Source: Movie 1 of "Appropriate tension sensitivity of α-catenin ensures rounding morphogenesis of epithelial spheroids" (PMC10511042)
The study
The authors ask what the tension sensitivity of α-catenin does in three-dimensional epithelial morphogenesis. α-Catenin links cadherin adhesions to actin and binds vinculin when under tension. They use R2/7 cells, an α-catenin-deficient subclone of the human colorectal cancer line DLD-1, stably expressing wild-type or altered mouse αE-catenin.

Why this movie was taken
It is a first test in suspension culture, away from a stiff substrate. Dispersed cells were seeded in non-adherent round-bottomed wells and filmed by time-lapse phase-contrast microscopy, with no fluorescent marker. Left panel, labelled 1-906(WT): cells with full-length wild-type α-catenin. Right panel, labelled 1-402: cells with a C-terminal deletion that binds vinculin very strongly. The printed clock runs from 00:00 to 001:18:15, read here as days:hours:minutes, about 42 h; with 127 frames this is about 20 min per frame. Scale bar 100 µm.

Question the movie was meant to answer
How do the arrangement, overall shape and outline of the cells change over time in each panel, and do the two panels differ?

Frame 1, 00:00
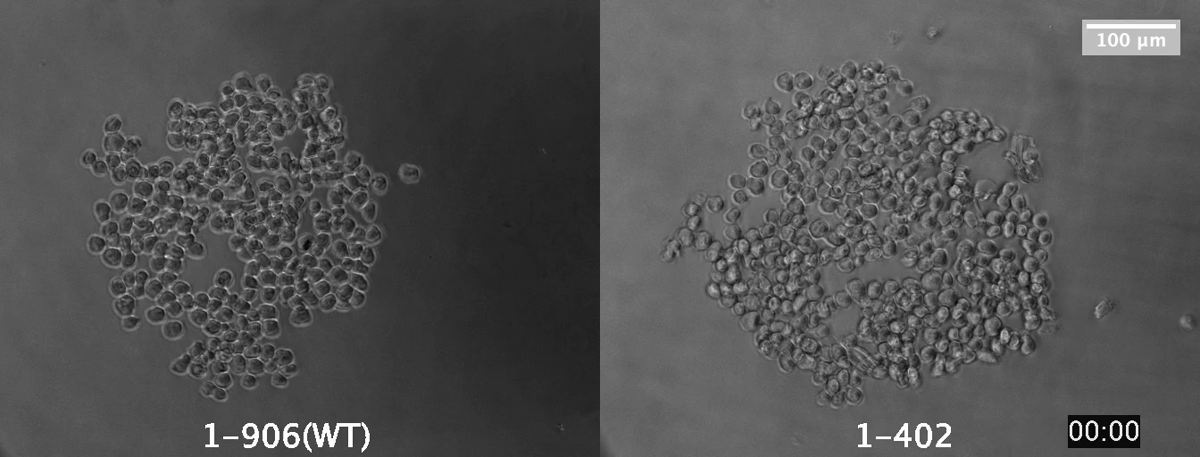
These are epithelial cells without a substrate to pull on, so each aggregate's shape must come mainly from the cells' own adhesion and actomyosin contraction. E-cadherin joins neighbours, and β-catenin connects it to α-catenin, which binds actin. From other work, pulling opens the middle of wild-type α-catenin and exposes its vinculin site (PMC8091058), so vinculin reinforces junctions under load. The 1-402 fragment keeps the β-catenin and vinculin sites but lacks the inhibitory region and the C-terminal actin-binding domain. It should therefore bind vinculin without needing tension and reach actin mainly through it. The movie asks whether such a permanently "on" link can replace a force-regulated one as the cells build a three-dimensional tissue.

At 00:00 both populations are still collections of individuals. Gravity and the curved well have probably gathered them into loose, thin rafts, where rounded cells keep separate outlines, gaps remain and the margins are ragged. Some wild-type neighbours already abut along flattened borders, though contact alone doesn't prove mature junctions, and one cell sits apart from the raft. The 1-402 raft starts broader, roughly 400 to 440 µm against about 340 µm, and covers about 1.3 times the area with more overlap between cells. It probably holds more cells, so later differences in size must be judged against this unequal start.

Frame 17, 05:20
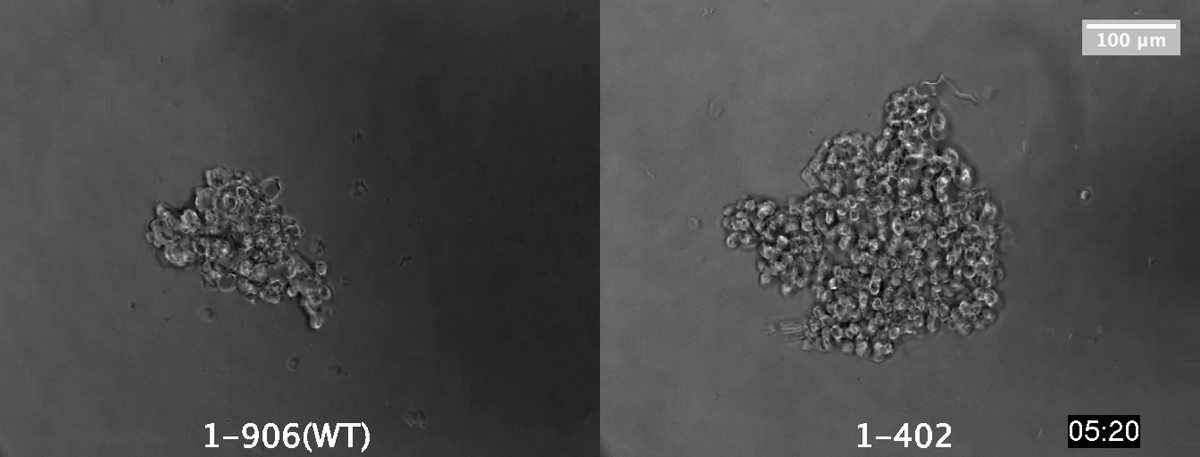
Both populations are drawing themselves together, but wild-type cells do so faster and further. Cadherin contacts probably spread while cortical actomyosin pulls on them, shrinking the free surface and stacking the thin raft into a thicker aggregate. Neither raft shrinks evenly. From 00:40 to 02:20 the wild-type sheet pulls itself into arms with clefts and holes between them, as if cells contract onto their nearest neighbours and tear weaker joins. These gaps close by about 02:40, and the arms fold in over the next 2 h. An opening also forms in the 1-402 raft, is widest around 02:20 and fills by about 03:20 to 03:40, so gap closure differs less than overall compaction.

By 05:20 the wild-type cells form an irregular clump roughly 220 µm long, with overlapping cells and indistinct borders. Its projected area is about 27% of the original, while the 1-402 sheet, still around 320 µm across, keeps nearly 60%. Unequal starting size alone doesn't readily explain that proportional gap, though larger rafts may compact more slowly. The 1-402 cells clearly cohere, yet most remain individually rounded, suggesting that their vinculin-dependent link holds neighbours but transmits contraction less effectively at this stage. Neither aggregate has smoothed its outline: lobes still project from both.

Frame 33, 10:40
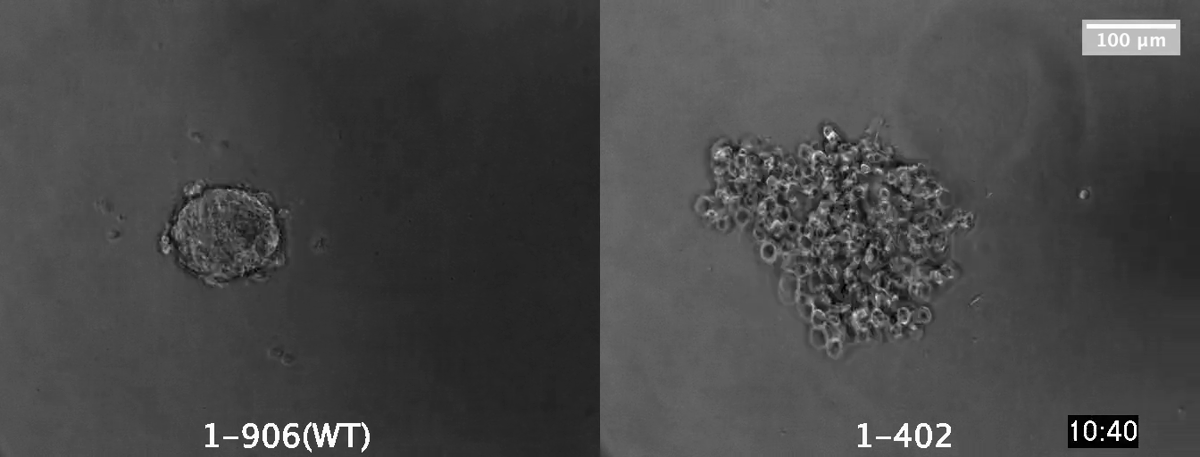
The wild-type aggregate now behaves as one cohesive tissue: it rounds up and its cells seal against one another. The trailing lobe is still there at 06:20 and draws in by about 08:00. By 09:00 to 09:40 an oval body has a continuous rim, and at 10:40 it measures roughly 120 by 100 µm, with cell borders barely resolvable. Spreading contacts and contractile cortices probably give it high surface tension, with wild-type α-catenin passing force from cell to cell. A few small rounded bodies stay at its surface, perhaps cells that were dying or failed to integrate.

The 1-402 cells stay together but don't compact much. Their arms persist to 09:40, then the raft changes outline, possibly by folding or turning, yet still spans about 300 µm. Its cells remain round and separately outlined, some more loosely packed at the margin. Because this failure shows between individual neighbours, raft size alone explains it poorly. It supports weak contact expansion or force transmission, though phase contrast can't say which.

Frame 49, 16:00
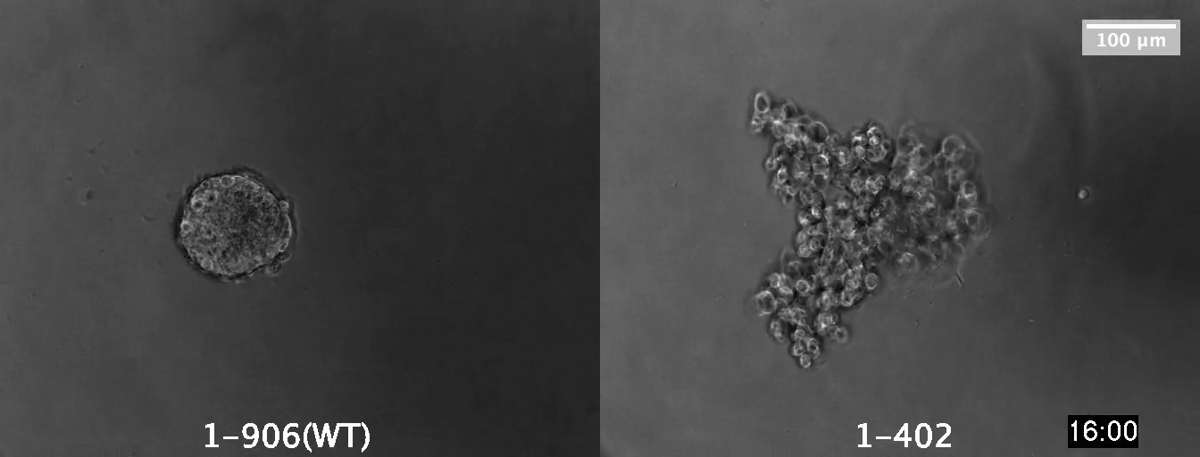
The wild-type tissue has largely finished compacting and is now refining its shape. Its oval body becomes nearly circular, and its mean width rises from about 107 µm at 10:40 to about 117 µm. Continued rounding without shrinkage fits a cohesive, slowly flowing tissue in which surface tension smooths out remaining corners, such as the shoulder still present at 15:00. Absorbed rim cells or slight flattening could explain the added width. By 14:20 most of the rim has lost its small bodies, but a few stay attached along one side to 16:00, and sharply outlined round cells now stand out within the body. The missing bodies were either absorbed or shed, so my suggestion that they failed to integrate remains open.

The 1-402 aggregate changes shape without rounding. A lobe joined by a narrow neck at 11:40 swings around the main mass by 14:20 without detaching, and by 16:00 the cells form a three-armed cluster still about 310 µm long. Its contacts therefore hold but let the cluster bend like a loose chain. Drift or uneven contraction could drive this motion. The softly focused arm probably lies at another height, so projected area is a poor measure of compaction here, but the persistently round cells still argue for weak contact expansion.

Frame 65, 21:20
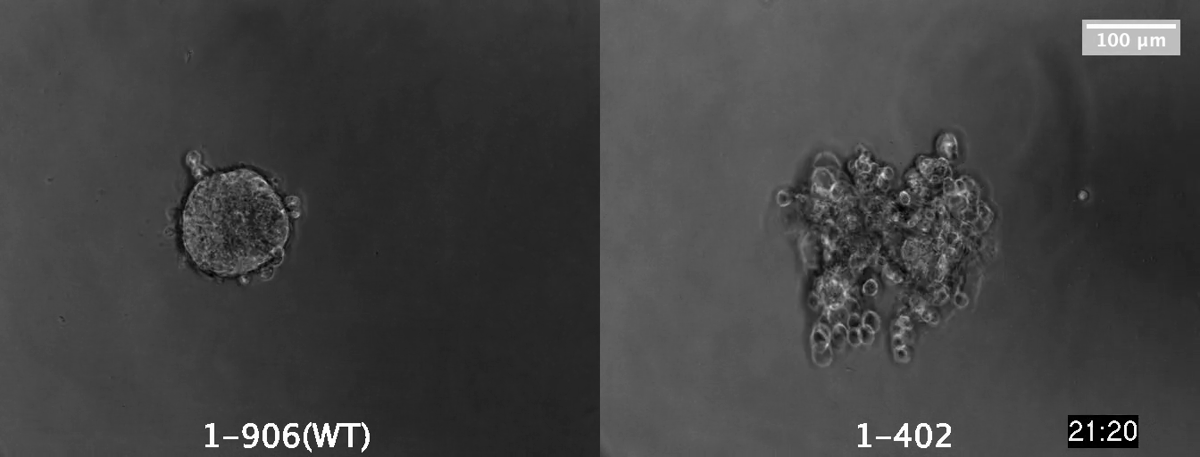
The wild-type tissue has reached a near-steady form: its mean diameter changes only from about 117 to 118 µm. Adhesion and cortical contraction are probably now balanced by the cells' resistance to further packing. Several round cells bulged at its rim at 17:00, and most of them are no longer distinct by 21:20. At least two seem to leave rather than smooth in. Both sit in the rim at 20:40, and at 21:00 they are gone, while a stalk of two round bodies projects from the same place. Other attached bodies hardly move, so the aggregate didn't simply turn. The pair may have been extruded, perhaps as dying or poorly adherent cells, or may have lain on the surface and swung outward. Small bodies stay along the opposite side throughout.

The 1-402 cluster keeps rearranging without rounding. Its arms open around a deep notch at 18:40, a cleft divides it at 19:40, and by 21:20 it is a lobed mass roughly 250 µm across, with single-file chains of round cells. Contacts that hold a chain yet leave its cells round fit adhesion without much contact expansion. From 18:40, some lobes contain knots where borders blur, perhaps local compaction or simply overlap. Tumbling probably contributes to these outline changes, so the smaller span isn't proof of shrinkage.

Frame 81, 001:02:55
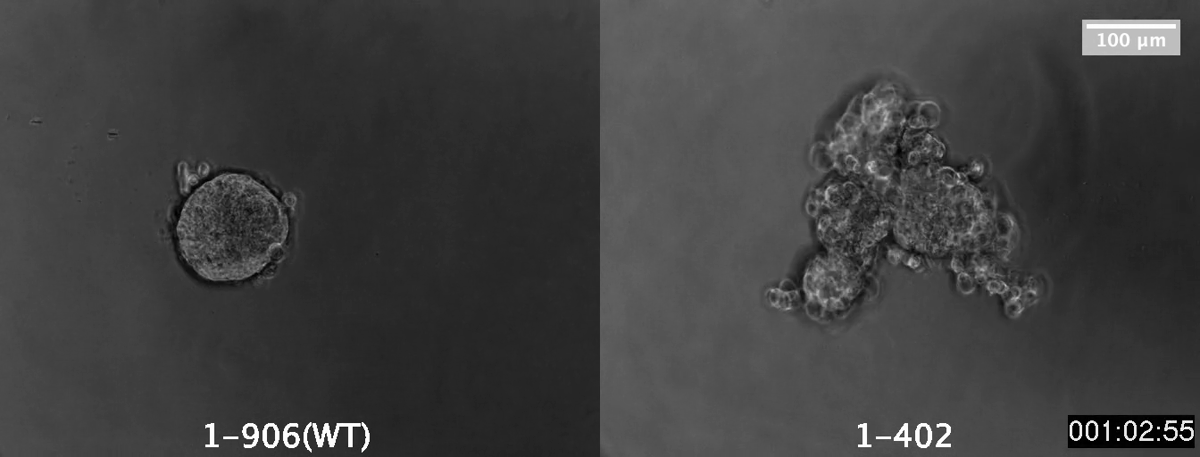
The 1-402 cells now compact, but locally, into several separate centres rather than one tissue. By 23:00, blurred knots have become rounded lobes. At 02:55 on day two, a mass roughly 110 µm across and a ball about 65 µm wide both have smoother edges and finely textured interiors where single cells are hard to pick out. Because these lobes keep this look as they swing around, overlap alone is now a poor explanation for the earlier knots, and my view that this link barely supports contact expansion was too strong. Vinculin-linked contacts can probably tighten, only slowly and unevenly. Deep clefts still part the lobes, and chains of round cells trail from them, so the whole still spans about 300 µm. Contraction probably pulls neighbours together within a lobe but passes poorly across the narrow joins.

The wild-type aggregate holds its circular form at about 120 µm. Small bodies stay at much the same places on its rim, so they are loosely tethered rather than promptly absorbed or shed.

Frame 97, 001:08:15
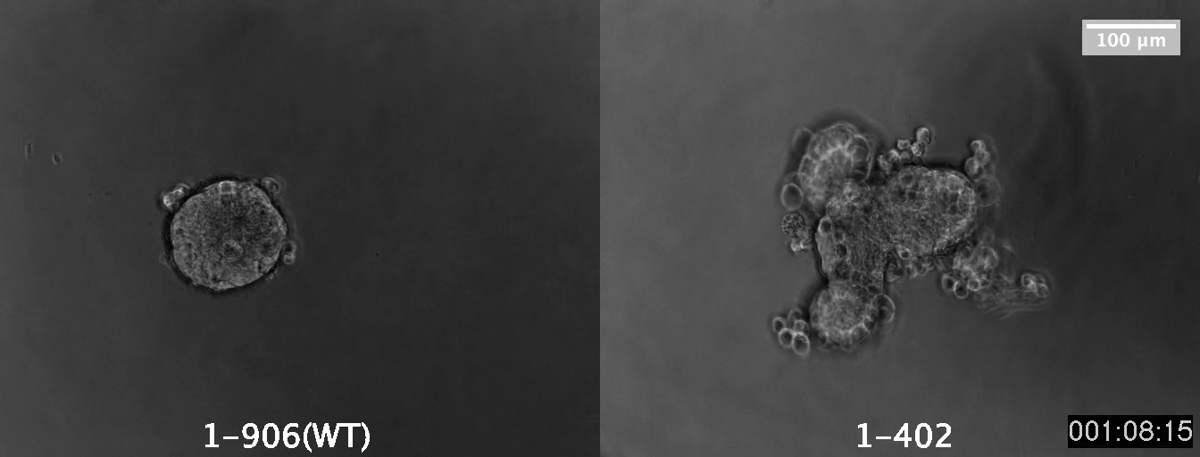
The 1-402 cells are now joining their separate centres into one branched tissue. At 02:55 a cleft still parted the middle mass from the larger one. By about 05:55 a broad bridge links them, its edge is taut and smooth by 07:15, and by 08:15 their texture runs through without a clear boundary. Contacts have probably spread across the cleft, so my idea that contraction passes poorly between lobes holds only where joins stay narrow.

Within lobes, the cells are becoming more epithelial: the upper lobe's rim now resolves into closely abutting cells, some wedge-shaped and arranged radially around its interior. This suggests an organised surface layer. In other work, suspended R2/7 cells with wild-type α-catenin put their apical side outward (PMC4231087), so a radial rim needn't surround a lumen, and phase contrast shows neither here. The lobes still don't merge into a sphere, and loose round cells stay tethered at the margin. One such group looks like a small smooth ball at 07:15 but a loose cluster again by 08:15, so its compact look may be a passing view or weak packing.

The wild-type aggregate stays compact and is slightly wider, about 124 µm. A few rounded cells now bulge at its rim, perhaps dividing or being extruded, so its surface isn't entirely static.

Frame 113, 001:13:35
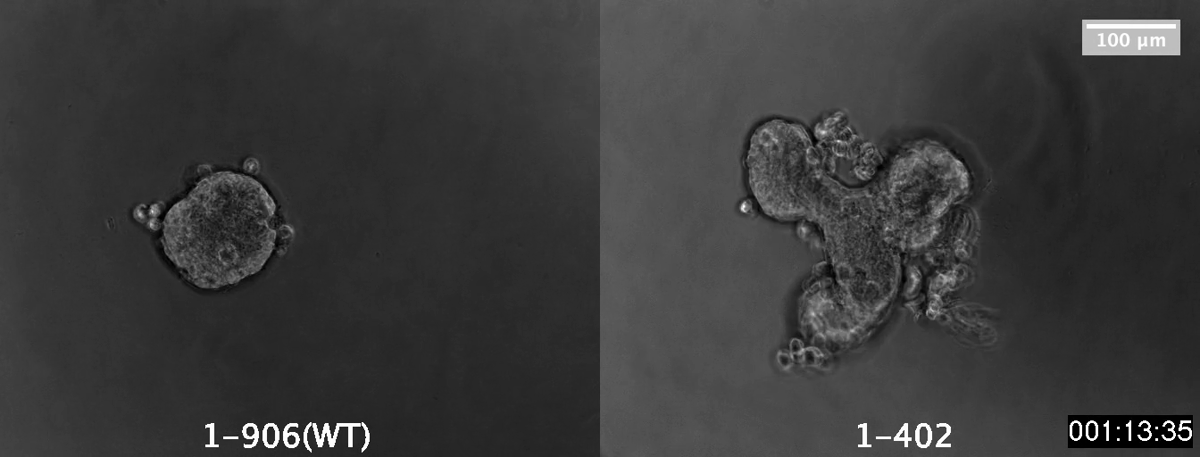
The 1-402 cells have consolidated into one continuous, three-armed tissue, but it keeps its arms rather than rounding up. At 08:15 the upper lobe still looked set against the trunk. By 12:35 to 13:35 a smooth, concave edge runs from it through the trunk to the neighbouring lobe, and the arms share a fine texture with few visible cell borders. Contacts have probably tightened across most of the tissue, so local compaction isn't what finally separates it from wild type. Whole-tissue rounding is: persistent concave edges suggest that cells rarely trade places, perhaps because permanently vinculin-bound junctions resist remodelling, although a larger branched body would also relax slowly.

The arms tilt and curl. The neighbouring lobe, continuous with the trunk at 12:15, now seems to overlie it, so its bright curved band could be a fold or tilted surface rather than a lumen. Loose round cells still cluster outside the tissue.

The wild-type aggregate is about 126 µm wide, up from 118 µm at 21:20, a slow widening that could reflect cell division or slight flattening. It appears to turn around 12:35, moving its attached bodies, and a shallow dent at its rim may simply reflect that new view.

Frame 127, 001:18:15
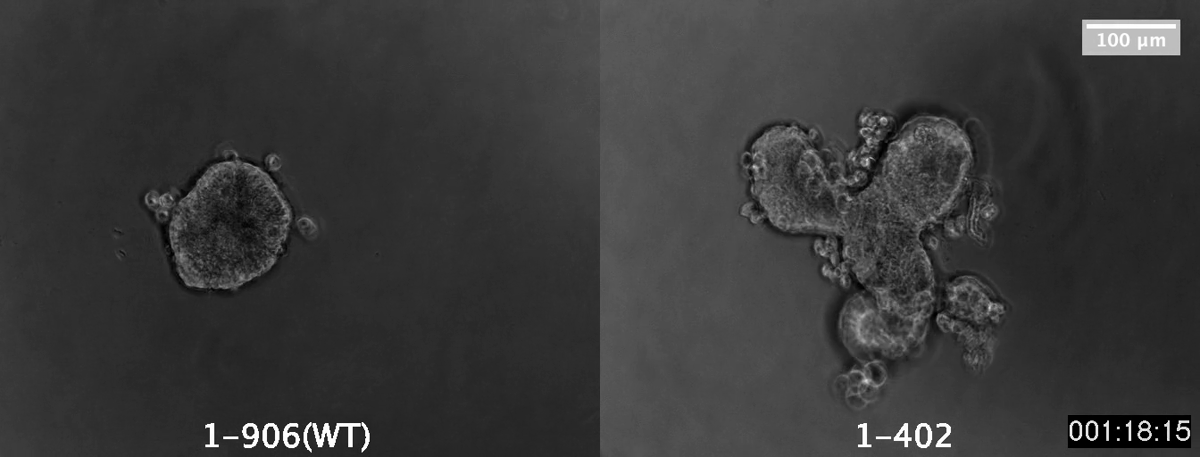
The 1-402 tissue keeps its branched shape to the end without rounding. The lobe that looked set against the trunk at 13:35 is broadly continuous with it again by 15:15 to 16:35. That lobe had already merged by 08:15, so it has probably tilted back into view rather than newly joined. Its curved band fades as it turns, favouring a tilted surface over a lumen there. The final three-armed body spans about 300 µm. The lower lobe still shows a bright curved band behind radially arranged cells, which could be a curled layer or a cavity. Beside the trunk, loose cells look like a small, smoother-edged ball at 17:35 and 18:15 but looser between these times, so compaction of these stragglers is uncertain. Other round cells stay loose between the arms.

The wild-type dent is gone by 14:15 and a smaller notch shows at 16:15, fitting changes of view. The aggregate then widens from about 129 to 136 µm within 80 min and ends slightly angular at about 137 µm. That step is too fast for growth alone and suggests relaxation, flattening or turning.

Overall, both links support cohesion, but only wild type produced one rounded tissue. Permanent vinculin binding probably makes junctions too slow to remodel, though missing direct actin binding and the larger starting raft remain alternatives in this movie.

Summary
Cells in suspension shape their tissue by balancing adhesion, contraction and neighbour exchange. Cadherin contacts spread, actomyosin probably pulls through the α-catenin link, and cohesive tissue rounds up if its cells can rearrange. Both populations began as loose rafts. The wild-type raft first pulled into arms with open clefts, closed them by about 02:40, formed an irregular clump at 27% of its starting area by 05:20 and a continuous-rimmed oval by 10:40, and became nearly circular by 16:00. It then widened slowly from about 117 to 126 µm, and late on more quickly to a slightly angular 137 µm.

The 1-402 cells kept nearly 60% of their area at 05:20 and stayed individually rounded beyond 10:40, in a flexible, lobed cluster. Local knots appeared from 18:40 and were clear compact lobes by 02:55 on day two. Bridges joined these lobes from about 05:55, and by 13:35 most cells formed one three-armed tissue with smooth, concave edges, which kept its arms to the end. The 1-402 link therefore supports slow, local compaction but not whole-tissue rounding here, probably because its junctions remodel poorly.

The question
The panels differ clearly in arrangement, overall shape and outline. Wild-type cells go from a ragged raft to one compact, nearly circular aggregate whose cell borders are barely resolvable (00:00, 10:40, 21:20). The 1-402 cells remain loose and separately outlined at 10:40, form lobes and chains at 21:20, and become a branched body with smooth arms and loose cells outside it (day two, 08:15 and 18:15). The movie answers the descriptive question clearly, but explains the difference only partly. It shows one aggregate per construct, the 1-402 raft started about 1.3 times larger in area, and 1-402 lacks direct actin binding as well as binding vinculin strongly. Other movies of the study narrow this. Cells with the single-residue change L378P, grouped with 1-402 as increased tension sensitivity, also stay lobed with loose cells, although they should keep the actin-binding domain. L344P cells, classed as decreased sensitivity, form compact, rounded bodies. Loss of actin binding is therefore probably not needed for the failure to round.

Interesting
1. The 1-402 cells compact in several centres, which then join without rounding. Fusion may work while relaxation stalls. In another movie of the study, two touching wild-type spheroids merge within 9 h while L378P spheroids keep a deep neck between them, which fits slow relaxation. I am fairly sure of the sequence, less of the cause. Matching cell numbers, tracking labelled nuclei and depleting vinculin would test whether slow neighbour exchange is responsible.

2. Some 1-402 lobes show wedge-shaped cells arranged radially (day two, 08:15), and the lower lobe ends with a bright curved band. This could be a polarised layer around a cavity, or simply a curled sheet. Suspended R2/7 cells with wild-type α-catenin turn their apical side outward (PMC4231087), so a radial layer doesn't imply a lumen. Confidence is low. Confocal sections stained for ZO-1, an apical marker and F-actin would decide.

3. Round cells stay loosely attached outside both tissues, more of them in 1-402. In wild type, two rounded rim cells at 20:40 are replaced at 21:00 by a stalk of two bodies outside the same spot, so some may be extruded. Others may be dying or expressing too little α-catenin. I am sure they persist, unsure what they are. A death dye with α-catenin and E-cadherin staining would separate these possibilities.

